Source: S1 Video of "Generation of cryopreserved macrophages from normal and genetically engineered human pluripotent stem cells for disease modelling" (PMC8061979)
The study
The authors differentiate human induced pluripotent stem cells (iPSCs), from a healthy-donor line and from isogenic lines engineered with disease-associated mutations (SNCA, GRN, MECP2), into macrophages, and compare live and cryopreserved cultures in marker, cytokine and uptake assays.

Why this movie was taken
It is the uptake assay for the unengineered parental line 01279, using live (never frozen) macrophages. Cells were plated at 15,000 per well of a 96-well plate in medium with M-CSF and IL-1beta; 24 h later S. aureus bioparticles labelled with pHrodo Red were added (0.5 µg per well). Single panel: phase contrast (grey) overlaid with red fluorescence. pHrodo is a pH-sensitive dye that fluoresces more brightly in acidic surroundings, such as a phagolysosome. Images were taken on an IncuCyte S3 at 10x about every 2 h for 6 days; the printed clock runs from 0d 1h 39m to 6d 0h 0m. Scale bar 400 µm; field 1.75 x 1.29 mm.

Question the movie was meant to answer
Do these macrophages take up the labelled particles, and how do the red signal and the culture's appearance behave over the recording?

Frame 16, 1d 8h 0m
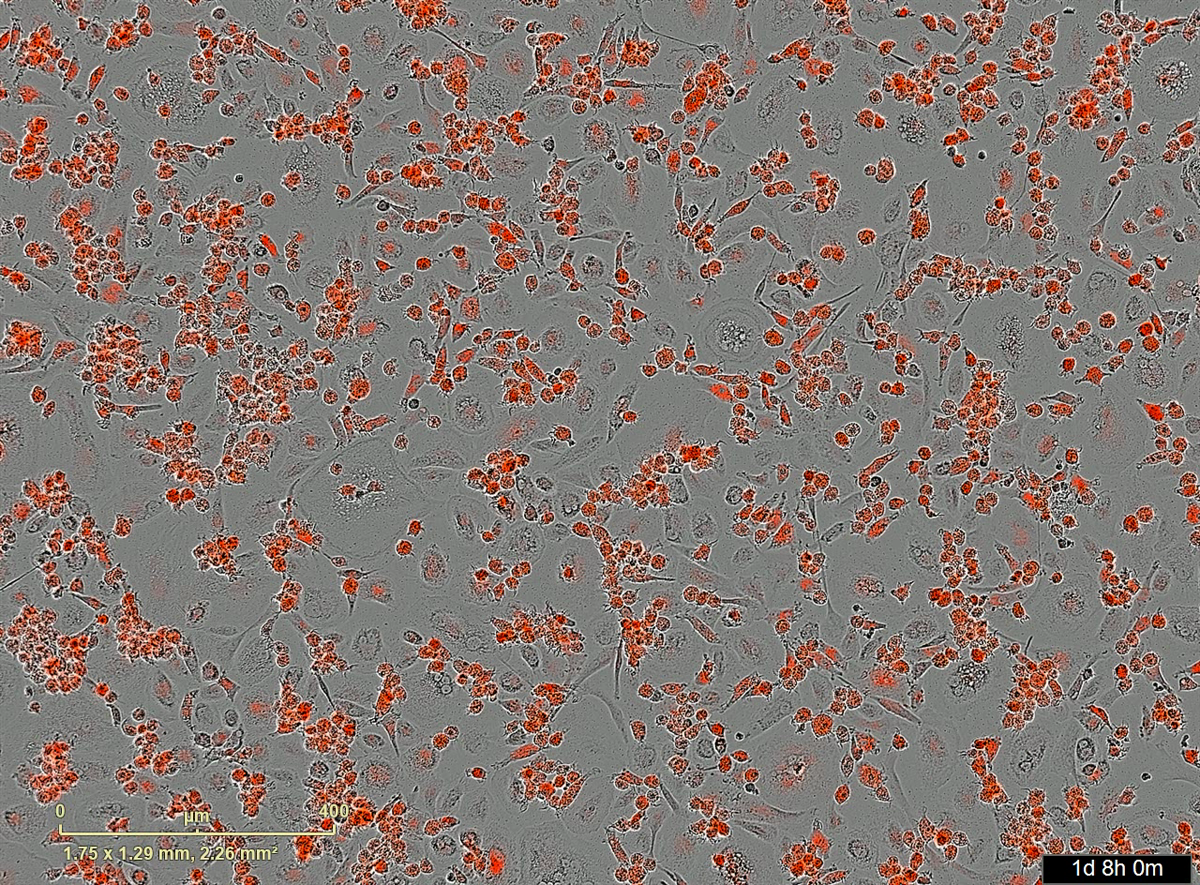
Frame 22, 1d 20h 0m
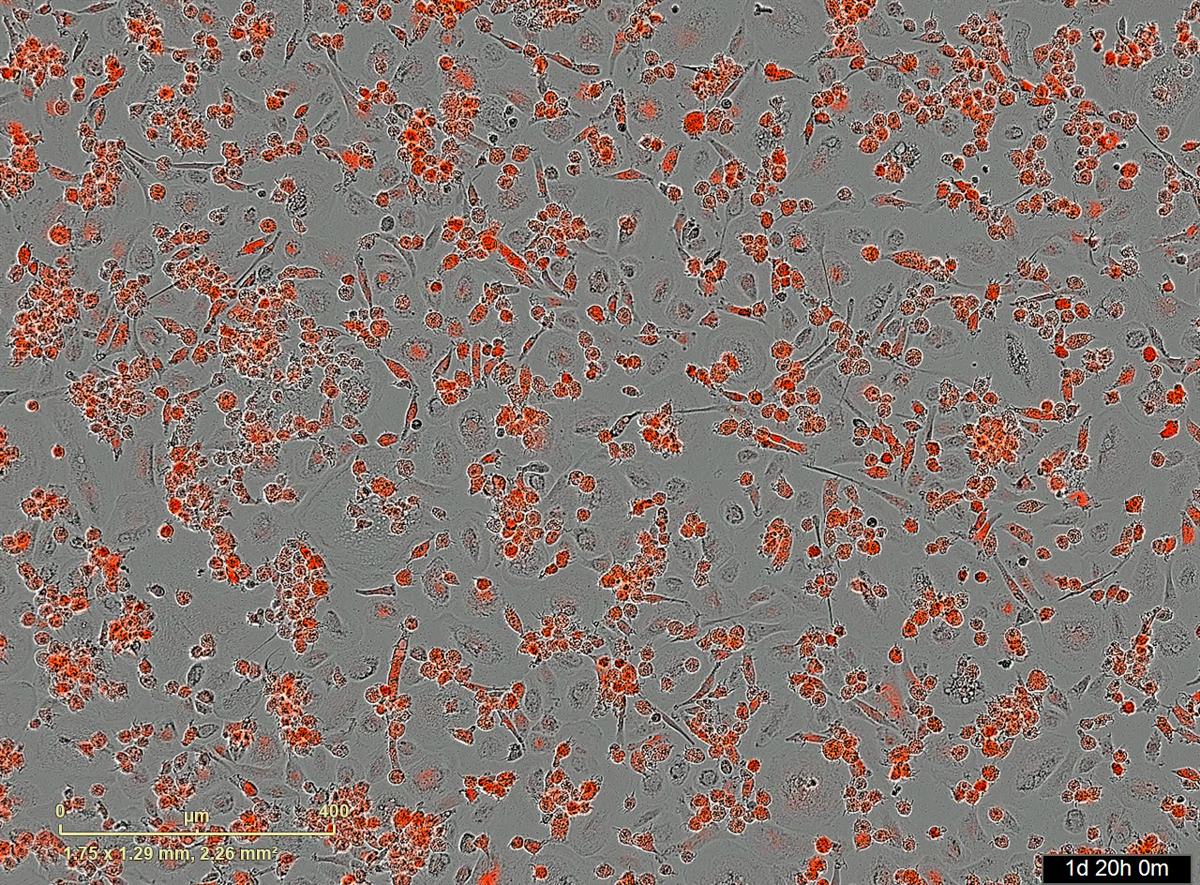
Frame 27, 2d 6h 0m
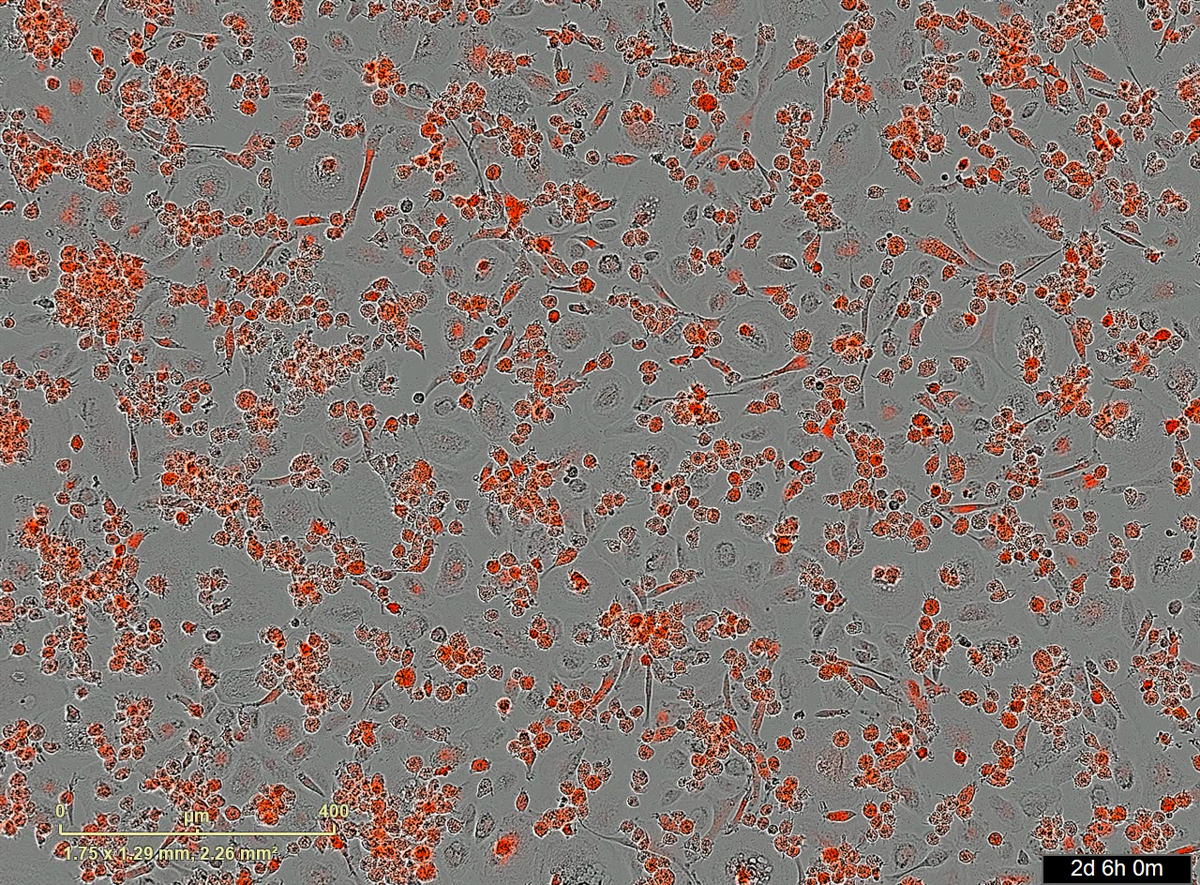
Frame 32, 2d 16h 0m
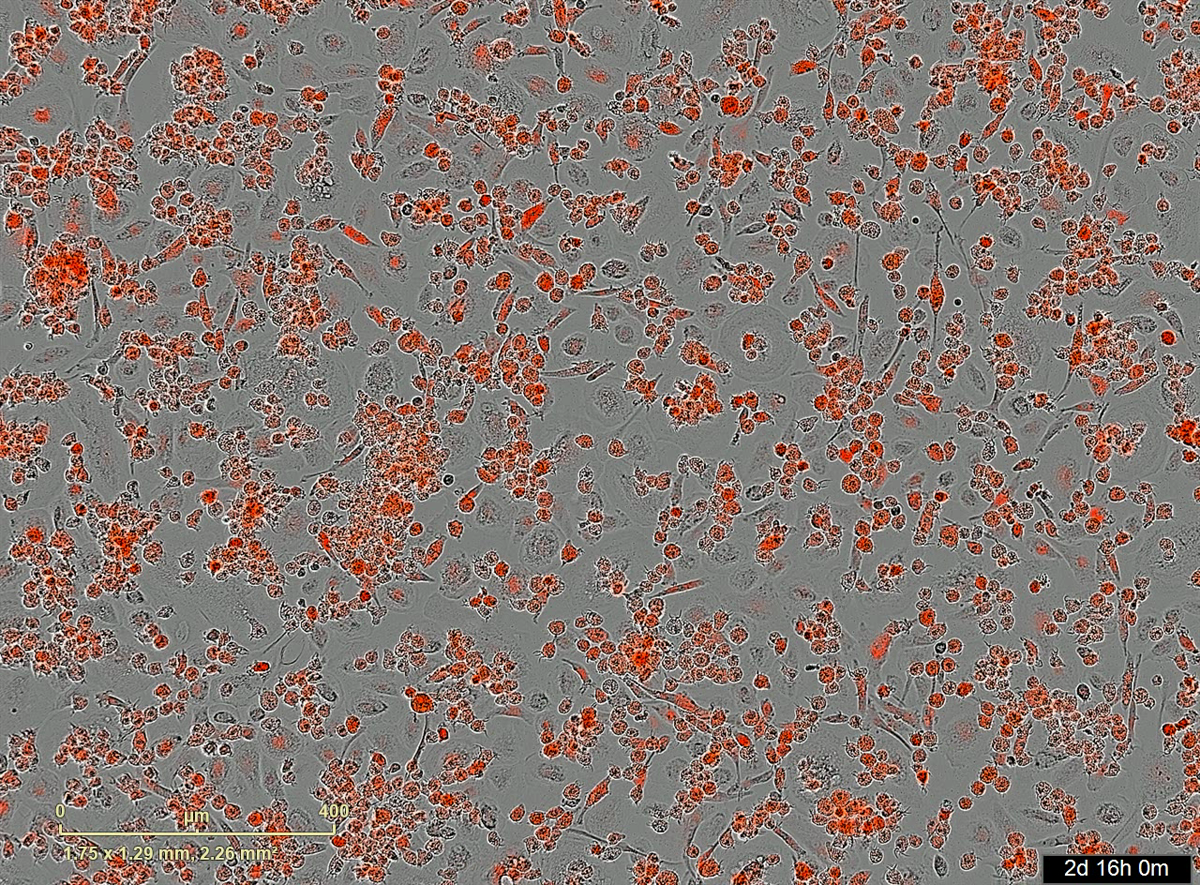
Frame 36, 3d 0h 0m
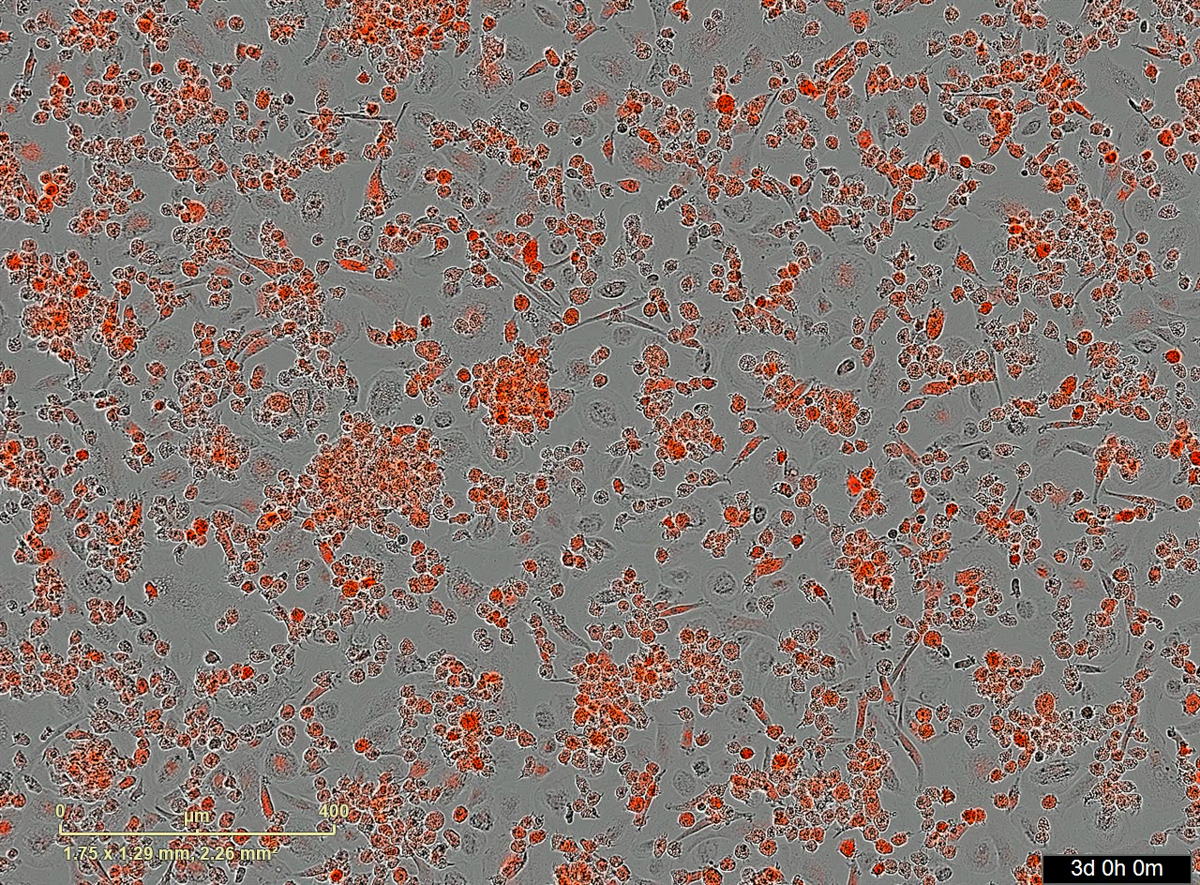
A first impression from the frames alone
Compact macrophages roughly double while each becomes paler and the field's total pHrodo keeps rising. Frames and notes: open plastic fills with outlined, labelled compact cells. The typical cell's pHrodo falls about 40% after 32 h, while the field total rises by nearly half, part of it in one mound. Established: stem-cell-derived macrophages are usually described as barely proliferating, and no particles were added after the start. Inference: a proliferating macrophage or progenitor subset, kept going by M-CSF, may split acidic cargo between daughters while uptake continues. If so, the falling signal per cell is dilution rather than lost acidification, and whole-well signal cannot be read as uptake per cell. Alternatives are drift or settling of cells into the field, spread cells rounding up, and unstacking of piles.

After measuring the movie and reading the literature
Healthy-line macrophage culture filled in during uptake test
In one field of one healthy, never-frozen macrophage culture, small round cells nearly doubled over about four and a half days while the typical cell's red particle signal fell by more than a third; this gain was seen in 1 of the 6 movies measured, and no cell division was seen, so its cause is untested.

First, what failed. The claim that macrophages divide and dilute their cargo needs visible divisions, and none were shown: isolated cells became two 25 times and two became one 28 times, and 24 large round cells gave no clear mitotic figure. With one image every 2 h and no positive control, this null is weak. Whole-well counts and cycling markers cannot be had from this movie. Paling is no proof either: in 5 of 5 other movies red per cell fell without a comparable cell gain.

What is seen is sound. In this one field, compact detections go from 1757 at 32 h to 3318 at 144 h, 1.9-fold, and their area grows 1.7-fold; other thresholds agree. The gain is steady, present in 11 of 12 blocks and equal at border and interior. It occurs in 1 of 6 movies measured; among the rest the largest change upward is 9% (S7).

Median red per detection falls 38%, the mean about 27%. The population shifts rather than every cell fading: weakly labelled detections more than triple (621 to 2040), unlabelled ones rise from 263 to 404, and bright ones fall only from 393 to 313. Total red rises 35%, about a third of it in one mound. Elsewhere background-subtracted red gains 4-6% in mid-movie, but summed per-detection red gains 25%, so the evidence for a fixed, shared cargo is mixed. The paper's mean curve plateaus after 50 h and then slips.

Slow proliferation remains my first choice at about 50%, because the middle fills as fast as the border and newcomers carry label. Gathering or settling of loose cells is close behind: the rise is nearly linear, and the field starts denser than even plating would give (inference).

The nearest opened work is the method paper, where signal depends on cell density. Cargo sharing at division and cycling or expansion of human iPSC-derived myeloid cells are known. What remains new is one field's history. Fig 5, S4 Fig and the passages read give total red per image without cell number. That may matter for the reported impairment of live engineered lines, since this field already has 1.6-2.8 times more detections at frame 1 and 4.3-6.7 times at the end. Yet near 50-60 h the signal gap exceeds the count gap, so number could explain only part. Dividing archived red by phase area or nuclei would test it.

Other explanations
1. Gathering or settling of loose round cells, about 38%. For: cells regroup between frames; near-linear gain; no division seen; start already above an even-plating estimate (inference); field is a small part of the well. Against: no edge front, equal interior gain; no matching gain in 5 other movies, though those hold fewer compact cells. Whole-well images would decide; none available. Net unstacking is unlikely because crowding grows: detections with 8 or more neighbours 320 to 1657, sparse ones 486 to 297.
2. Spread cells rounding up as the main cause, about 7%. For: shape changes seen. Against: too few spread cells by eye and a 1.72x rise in compact area. Spread cells were not counted separately, so this test is missing.
3. Segmentation artefact, under 5%: thresholds and texture area agree.
For the paling: cargo degradation, dye loss or bleaching. In 5 of 5 other movies median red fell f16-f71 without comparable cell gain (S7 9.0 to 0.2, S2 12.1 to 2.1) and thresholded total fell 22-67%. Late arrivals with less cargo would also lower the median. Paling is not specific to dilution.

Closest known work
Nearest, PMC5012892 (opened), the IncuCyte/pHrodo method paper on mouse macrophages: signal depends on cell density (Fig 2E). Same: total tracks cell number. Differs: 1 h assay at set densities. Left as new: only that, in one 6-day field, detections nearly double while red per cell falls.
PMC2535564 (opened): dividing J774 cells share ingested beads by chance. Same: cargo sharing. Differs: mouse line, divisions filmed.
PMC5312255 (opened): EdU pulse on human iPSC monocyte/macrophages in their first production week, described as the time of greatest division. Differs: younger harvested cells, no uptake assay.
PMC12833622 (opened): human iPSC macrophage yield about 5x of seeded monocytes. Differs: production stage.
PMC12052461 (opened): review; human macrophages reported to increase after eating apoptotic cells.
PMC7378060 (abstract only): M-CSF-dependent self-renewing mouse macrophages.

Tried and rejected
Threshold artefact: rejected. Crowding as sole cause of paling: rejected, sparse cells pale too. Front from field edges: not seen. Mound as sole source of rising total: rejected, it supplies about a third. Blank cells arriving as the main cause: disfavoured, though detections below 10 units rose 263 to 404. Divisions: 25 splits versus 28 merges, 0 clear mitotic figures in 24 galleries; underpowered, no positive control (a check returned no output). Paling as proof of dilution: rejected, 5 of 5 other movies pale without comparable gain. Not run, no calls left: hand counts, overlay checks in other movies, separate count of spread cells, S4 and S6 movies.

